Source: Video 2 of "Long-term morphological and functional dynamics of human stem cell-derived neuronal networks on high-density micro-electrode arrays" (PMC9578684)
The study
The authors differentiate human iPSCs (iNGN-EGFP line, doxycycline-inducible neurogenin-1 and -2) into neurons, reseed them at 4 days post induction (dpi) on PDL-laminin-coated high-density micro-electrode array chips, and follow network morphology and electrical activity for about 3 months. Cultures receive astrocyte-conditioned medium.

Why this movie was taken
It is part of the morphology description of untreated cultures. Green is EGFP fluorescence of the iNGN-EGFP cells; each whole-network image is stitched from 40 fields (10x) covering the sensor area (3.85 x 2.10 mm). Coloured dots and lines are manually tracked cell bodies and their paths; the meaning of individual colours is not stated. A: fluorescence overlaid with tracks. B: magnified top-left corner (red dashed box in A). C: trajectories alone. D: tracked positions alone. Scale bars: 500 µm (A, C, D), 200 µm (B). The printed clock runs from dpi 22 to dpi 90; imaging was roughly weekly, so many video frames may repeat or interpolate between time points.

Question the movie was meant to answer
What happens to the positions and spatial arrangement of the neurons on the sensor area over weeks of culture?

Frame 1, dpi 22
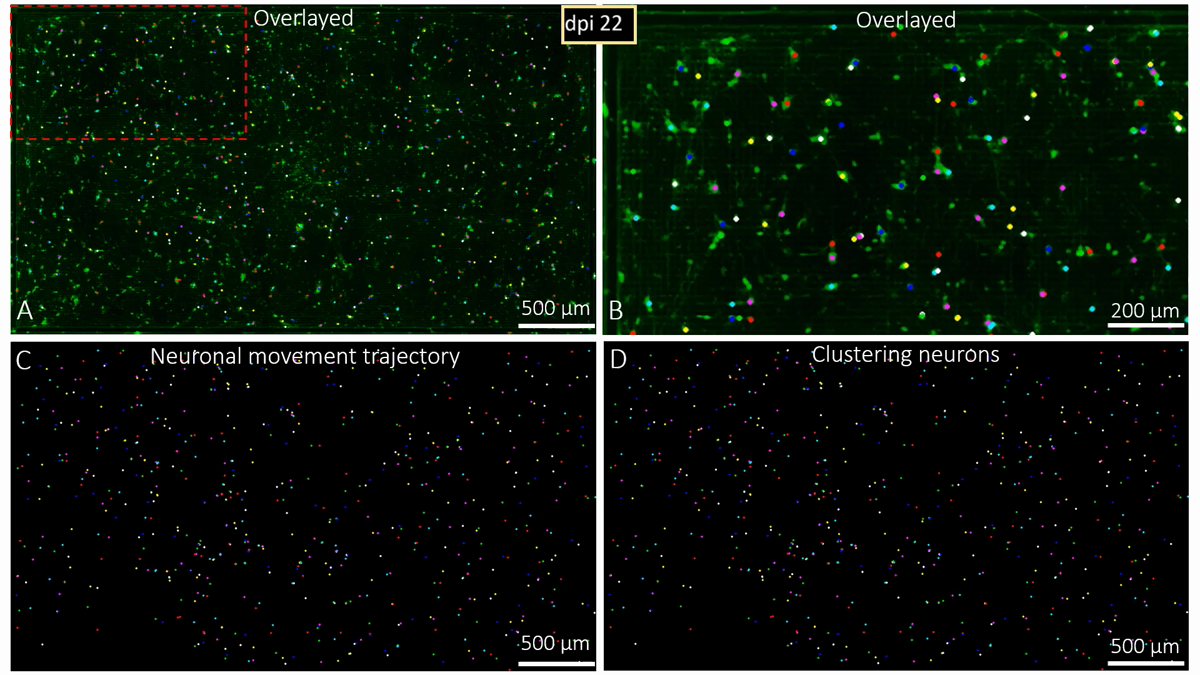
The culture is a network of human neurons made by forcing iPSCs to express neurogenin-1 and -2, which drives them out of the cell cycle and into a neuronal fate within days. With little division expected by now, changes in cell arrangement should come mainly from movement or loss of cells. EGFP fills cell bodies and, more faintly, neurites. Astrocyte-conditioned medium supplies soluble support, while PDL and laminin anchor the cells to the electrode array: PDL by charge, laminin through integrins. In other neuronal cultures, this anchorage competes with adhesion between neurons and tension in their neurites, and when the latter win, cell bodies are drawn into clumps. The tracks ask which side prevails over weeks, which also matters for electrode coverage.

At dpi 22, anchorage appears to be holding. Cell bodies lie spread across the whole sensor area, mostly singly or in groups of a few, and the magnified corner shows many spaced tens of micrometres apart, with faint processes between some of them. Small, brighter groups may be early aggregates or simply uneven seeding; one frame cannot distinguish these. The tracked positions are likewise scattered, with no paths yet. They sample only part of the population, since many EGFP-positive cells carry no marker, notably toward the lower left corner.

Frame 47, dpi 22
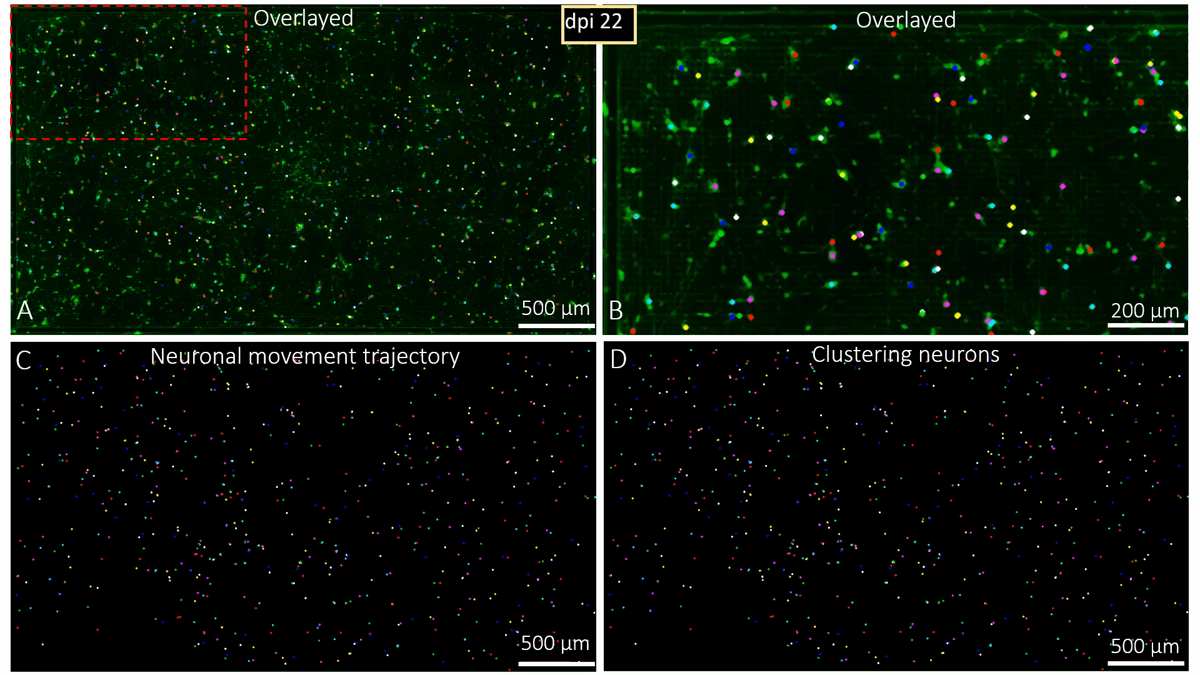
The neurons have not visibly moved. The clock still reads dpi 22, and every cell body, small group and tracked position stays where it was, with no path drawn behind any of them. This is most likely the same weekly image held on screen, so the stillness cannot be taken as evidence that the cells are firmly anchored or that neurite tension is low. Whether the small bright groups are early aggregates also stays open. The scattered layout therefore serves as the baseline: if adhesion between neurons and pull along their neurites overcome attachment to the PDL-laminin, the tracked cell bodies should converge on shared points at later ages, whereas detachment or death would remove cells without drawing their neighbours together.

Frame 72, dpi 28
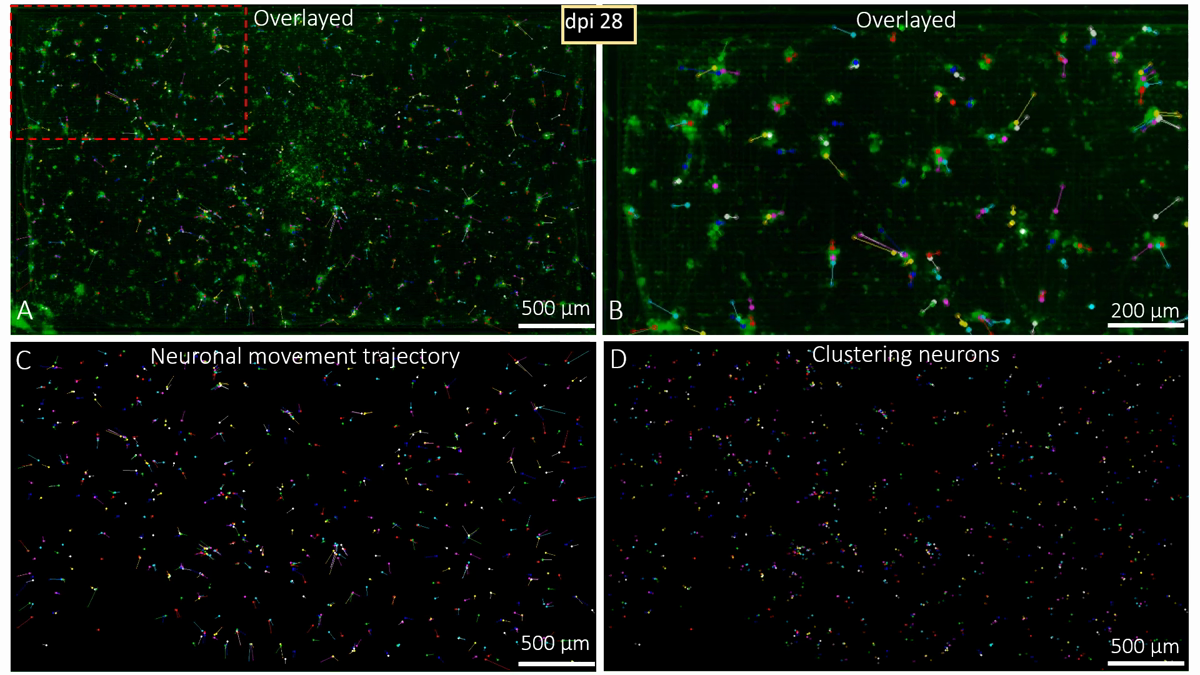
The neurons have begun to aggregate: over these six days, cohesion between neighbours is overcoming anchorage to the PDL-laminin. Paths from separate tracked cells run inward to shared endpoints, most clearly where a fan of them meets below the network's centre, and separable groups of tracked cells fall from about 430 to 330. Death or detachment alone would not draw survivors together like this.

Most clustering is local, around many small centres, but some cells at the left and lower borders already shift inward by about 100 µm. Several groups present at dpi 22 stay put and gain neighbours, so at least some were early aggregates. The longest moves in the magnified corner are about 130 µm, averaging under 1 µm per hour, slower than the roughly 3 µm per hour of rat hippocampal neurons on poly-D-lysine (PMC3222678). That fits gradual pulling by neurites, with cadherin- or NCAM-type adhesion probably holding cells once they touch, but the straight paths merely join two imaging days, so brief active crawling remains possible.

Two largely untracked populations change too. The central patch contains at least half again as many small EGFP-positive bodies, which could be incoming cells, fragments or cells that brightened. A bright mass about 300 µm wide, in several pieces, occupies the lower left corner, where cells lay scattered at dpi 22; part of a cell layer may have slid in from beyond the sensor.

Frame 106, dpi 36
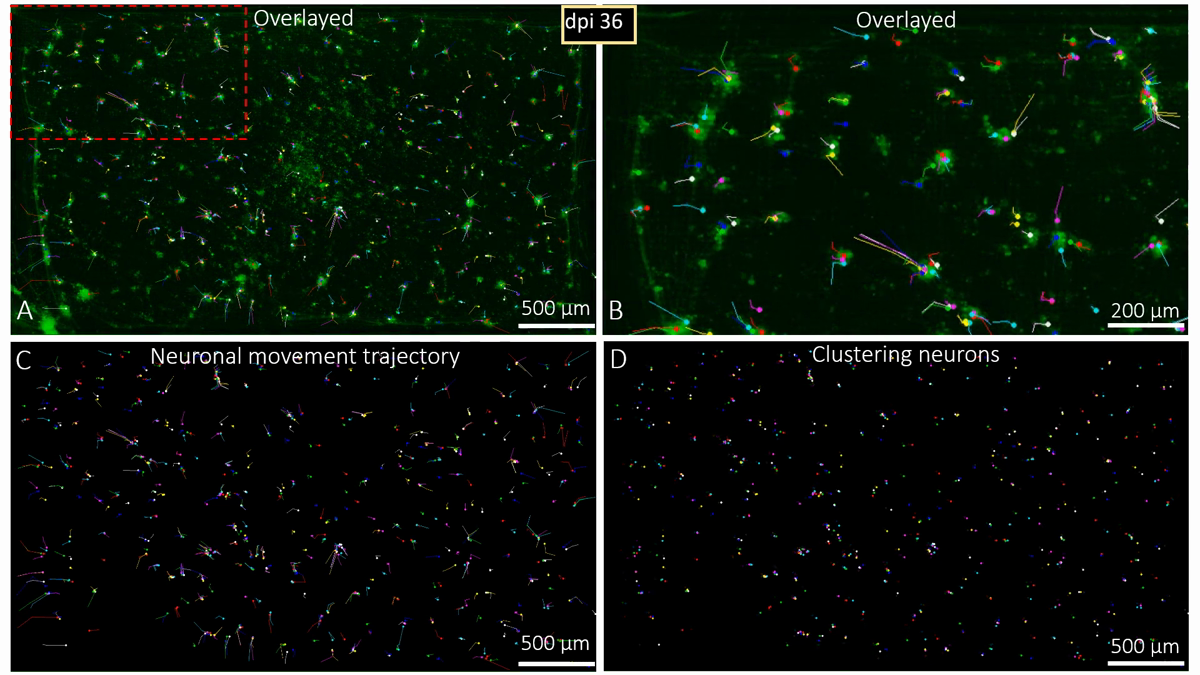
The neurons keep aggregating, mostly by consolidating the centres they had already formed. In the magnified corner, many cell bodies moved only tens of micrometres in these eight days, and clumps tightened. The clearest merger is near that corner's right edge, where several paths turn into one elongated, EGFP-bright aggregate. Many paths bend, so cells do not follow one fixed direction; probably the net neurite pull on each cell shifts as neighbours join or detach.

The inward movement at the borders grows stronger on the left. Many cell bodies there shift inward roughly in parallel, with paths now up to 150-190 µm toward the lower left, and a curved EGFP-positive strand, likely bundled neurites, also lies farther inside. Cells linked by a fascicle under tension would probably move together this way as anchorage gives, although slight image misalignment could add to it. The bright mass in the lower left corner has largely left the corner itself, and dense clumps now lie farther in, beside that strand, which fits the same inward pull.

The dense central patch of small, largely untracked EGFP-positive bodies has lost roughly a quarter of those it held at dpi 28; merging, death and detachment all remain possible.

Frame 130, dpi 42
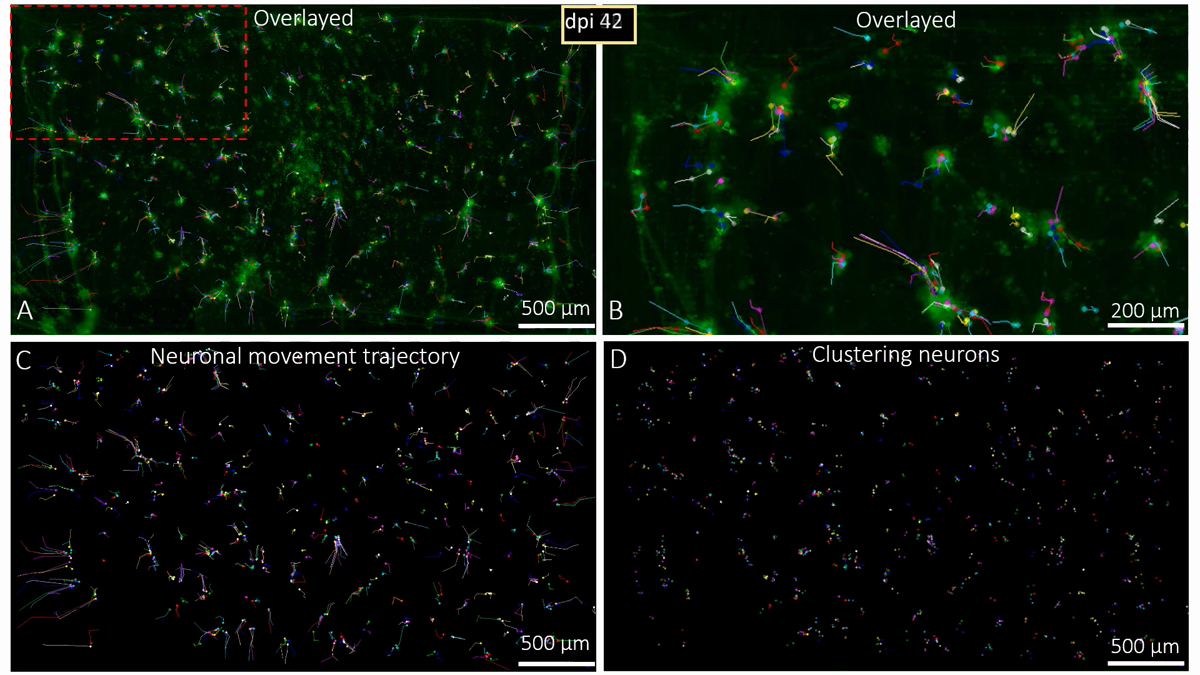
The neurons are now coarsening their clusters: whole aggregates join, as well as single cells. In the magnified corner, the group that had gathered at the end of the long, fanned paths travels onward together, roughly 90 µm, into the neighbouring clump, forming one larger EGFP-bright mass. Cohesion within that group therefore outlasts its hold on the PDL-laminin. Another clump takes in cells from opposite sides, while one tracked cell moves over 100 µm toward the group nearer the left border, so nearby centres probably compete for cells through unequal neurite pull.

The edges also draw inward. Paths at the left border now reach a few hundred micrometres, and many at the right border point the opposite way, as contraction would produce and a simple image shift would not. EGFP-positive strands beside both borders are probably neurite bundles carrying this tension. Clumps look hazier, perhaps from thickening into multilayered mounds, though softer focus could also explain it.

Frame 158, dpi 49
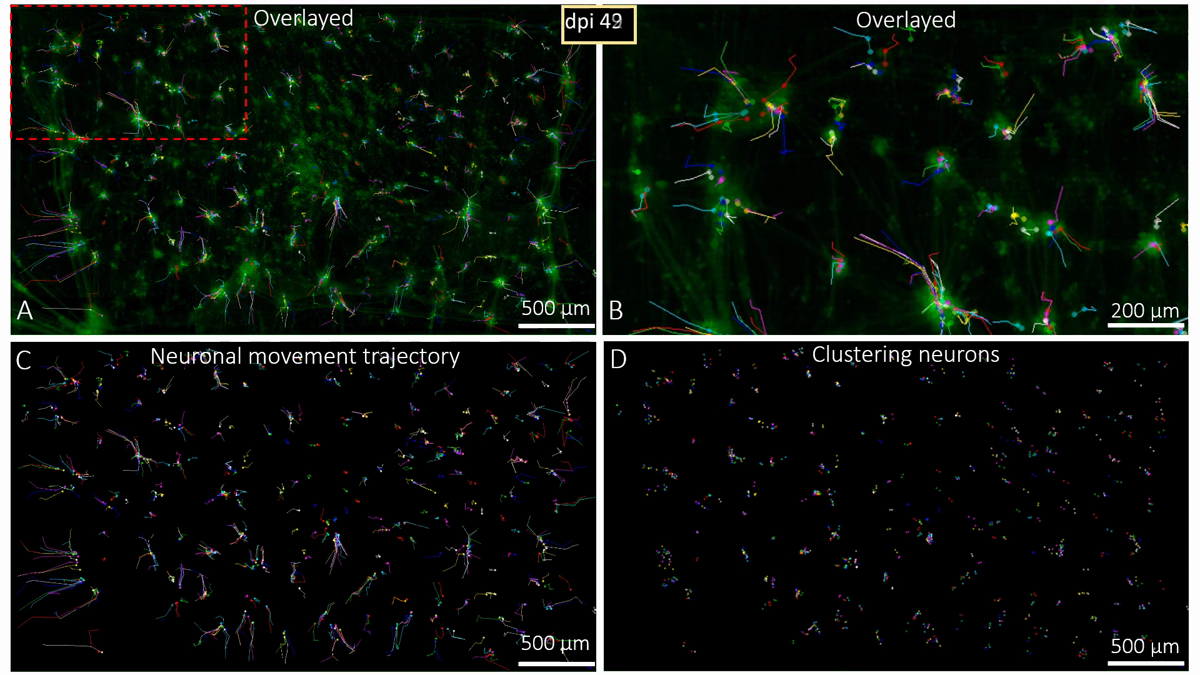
The clusters continue to merge, and the bundles linking them now stand out. In the magnified corner, tracked cells from the clump near the left border move roughly 100 µm inward, toward the next clump, which itself shifts little. A small pair of cells farther right likewise joins its neighbour. Two centres that seemed to compete for cells are thus being combined, while several other clumps barely move, perhaps because they are better anchored or pulled equally from all sides.

EGFP-positive strands fan from the large clumps and run between them, longest beside the left border. These are probably neurites gathered into fascicles by axon-axon adhesion, and their straightness suggests they are taut. Paths also lengthen inward at the lower and upper-right edges, extending the contraction seen at the sides. The view is still dissolving between imaging days, so doubled cells and intermediate positions here are not separate biological events.

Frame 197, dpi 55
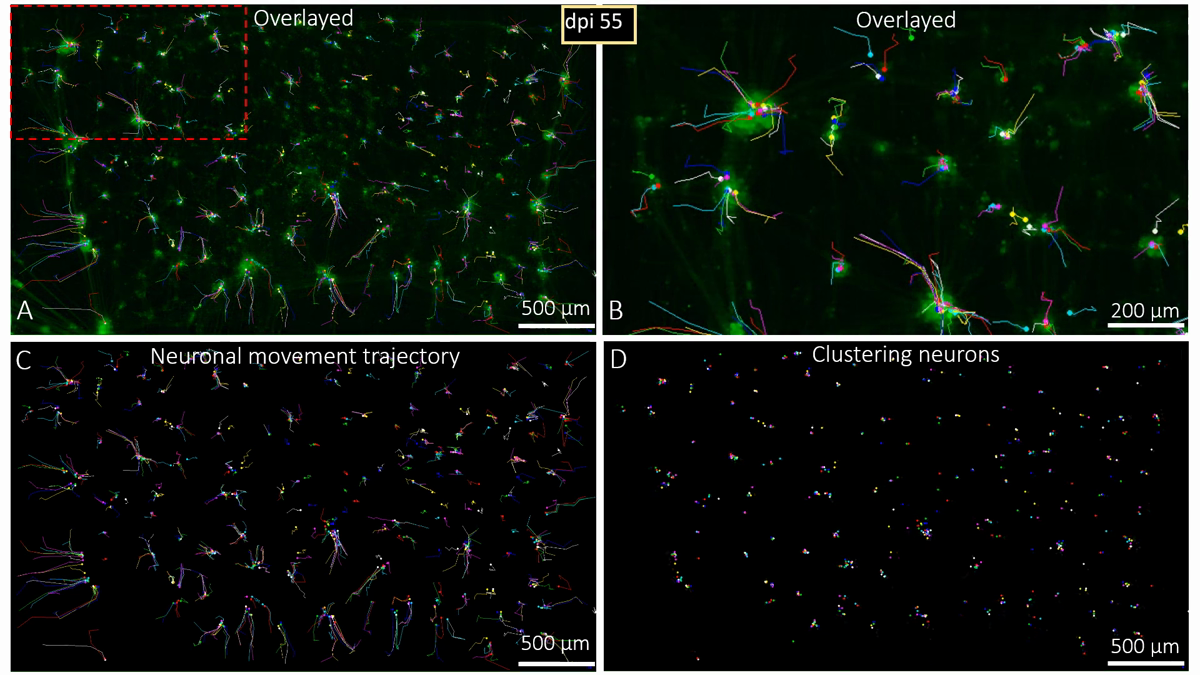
The neurons are compacting clusters they had already assembled in the interior, while the lower and right edges of the network are still being drawn in. In the magnified corner, the two subgroups near the left border finish merging: tracked cells that sat tens of micrometres apart meet between their former positions as one dense, EGFP-bright mass. Since both sides moved, this looks like mutual pulling rather than capture by a fixed centre. Just below, outlying cells are drawn into the neighbouring clump from opposite sides. Probably, short neurites contract and cell-cell adhesion spreads, swapping contact with laminin for contact with other neurons.

The large fan-fed clump and several small groups in the corner barely shift, so anchorage and opposing pulls may be near balance there. Clumps along the lower and right borders are not balanced: most move inward by about 30-50 µm, some by around 70 µm, and near the middle of the lower edge two neighbouring clumps close up into one. One small group above that edge travels more than 100 µm and joins a single cell.

The long fascicles between clumps, especially beside the left border, are much fainter, while cell bodies stay bright. Neurite thinning or loss, lower EGFP in axons, or a different focus or exposure could each explain this, so it does not show that the connections have gone.

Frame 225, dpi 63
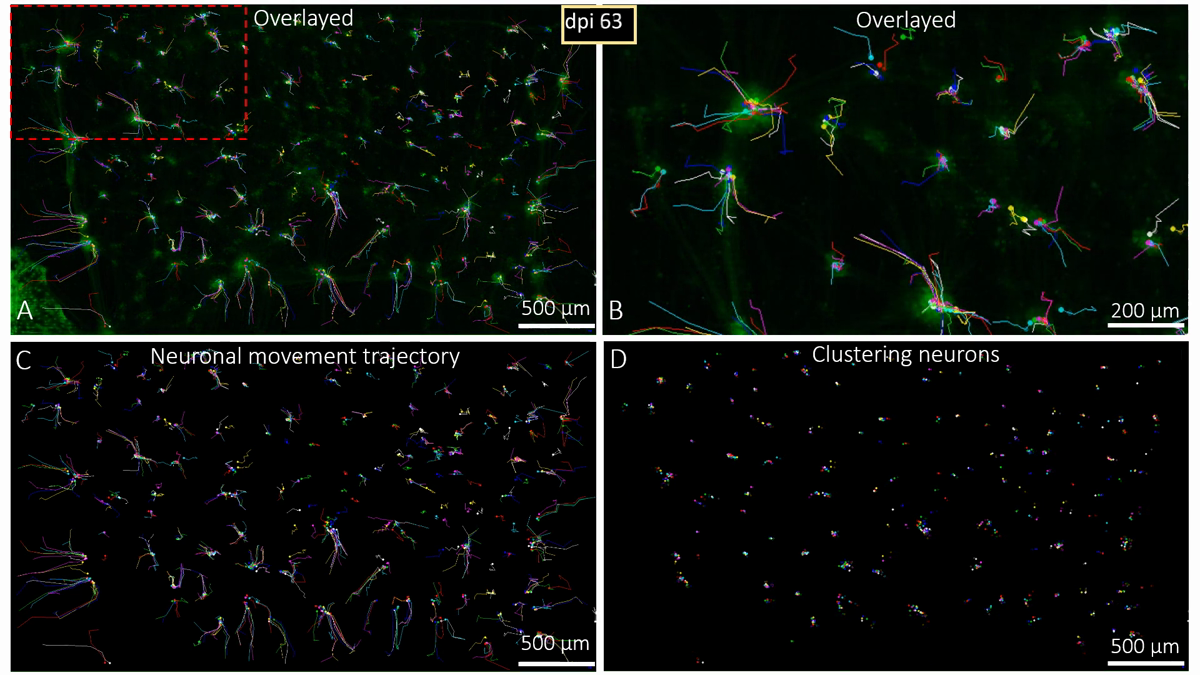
The clustered neurons are settling: over these eight days most centres travel little, and consolidation slows. In the magnified corner, the large clump near the left border and the fan-fed clump shift by about 25 µm or less. Across the network, small mergers still lower the number of separable tracked groups from about 170 to 150, and many right-border clumps creep inward by 20-35 µm. With most nearby cells already gathered, the remaining neurite pulls are probably close to balanced by opposing links and residual anchorage to the laminin.

The striking change is at the lower left corner, where a dense, granular EGFP-positive mass, roughly 400-500 µm across, now covers substrate that held mainly strands. It carries no tracks, so its origin is unknown. A smaller bright mass lay in this same corner at dpi 28 before shifting inward, so another cell layer peeling and being dragged in from beyond the sensor area is plausible; outgrowth of residual dividing cells is possible too.

Elsewhere, EGFP dims and the clumps' haloes shrink, which could reflect compaction, lower EGFP, cell loss or exposure.

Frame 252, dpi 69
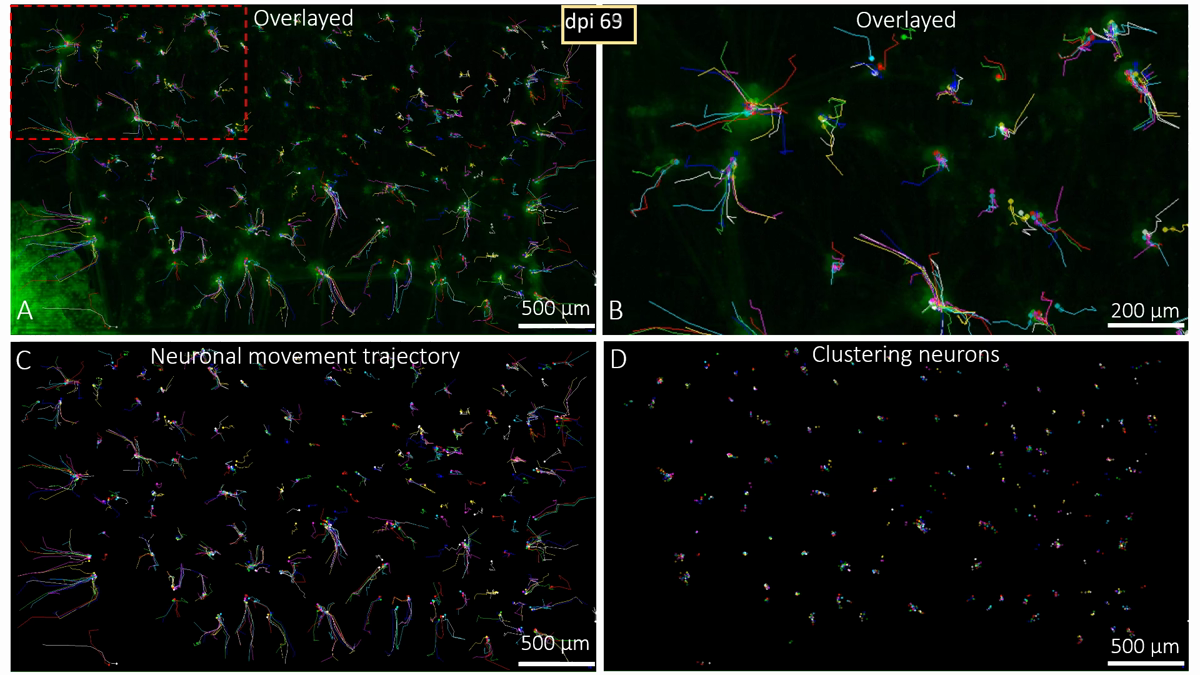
The EGFP-positive mass at the lower left is spreading across the array, while the clustered neurons hold nearly still. Its edge advances roughly 250 µm inward and over 300 µm along the left border in six days, and its interior brightens, so more or denser EGFP-positive material lies there. The long-tracked clumps just ahead of it shift inward by only about 30 µm as it nears them.

This weakens my suggestion of a peeled layer dragged in by neurite tension, which should have moved with the clumps pulling it. Outgrowth of residual dividing cells that escaped neurogenin-driven cell-cycle exit now looks more likely, though migration or unfolding of a loose sheet would also enlarge it. Without tracks or a division marker, the movie cannot decide.

Elsewhere the clusters make small adjustments: in the magnified corner, the clump near the left border moves about 30 µm toward its upper neighbour, so residual pulling continues near force balance.

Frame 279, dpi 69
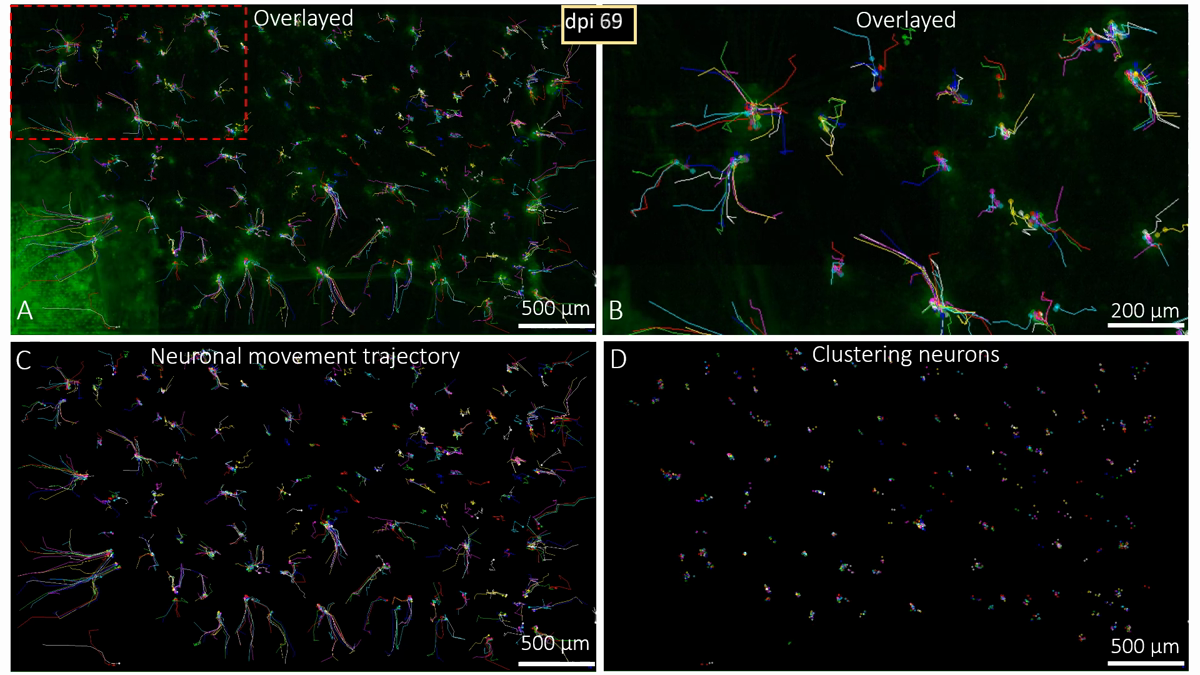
Between imaging days the neurons show no events of their own here: the view finishes dissolving into the dpi 69 image, holds it, then begins dissolving into the next imaging day while the clock still reads dpi 69. As that second dissolve starts, the clumps facing the lower-left mass appear roughly 140-175 µm farther inward, with their old and new positions visible together. Most other clusters, including those in the magnified corner, shift only slightly. That contrast suggests a local force: the mass may be pushing its neighbours, or fascicles may be pulling them as their outer anchorage to the laminin fails.

This step far exceeds the 30 µm I noted before, so cells and mass moving inward together is again plausible, and outgrowth of dividing cells is less favoured than I suggested. The mass's own advance is hard to judge, because the new EGFP haze ends along straight stitching-field borders, as out-of-focus light from thick tissue or uneven field background would. Some clump haloes also fade, but the dissolve alone could cause that.

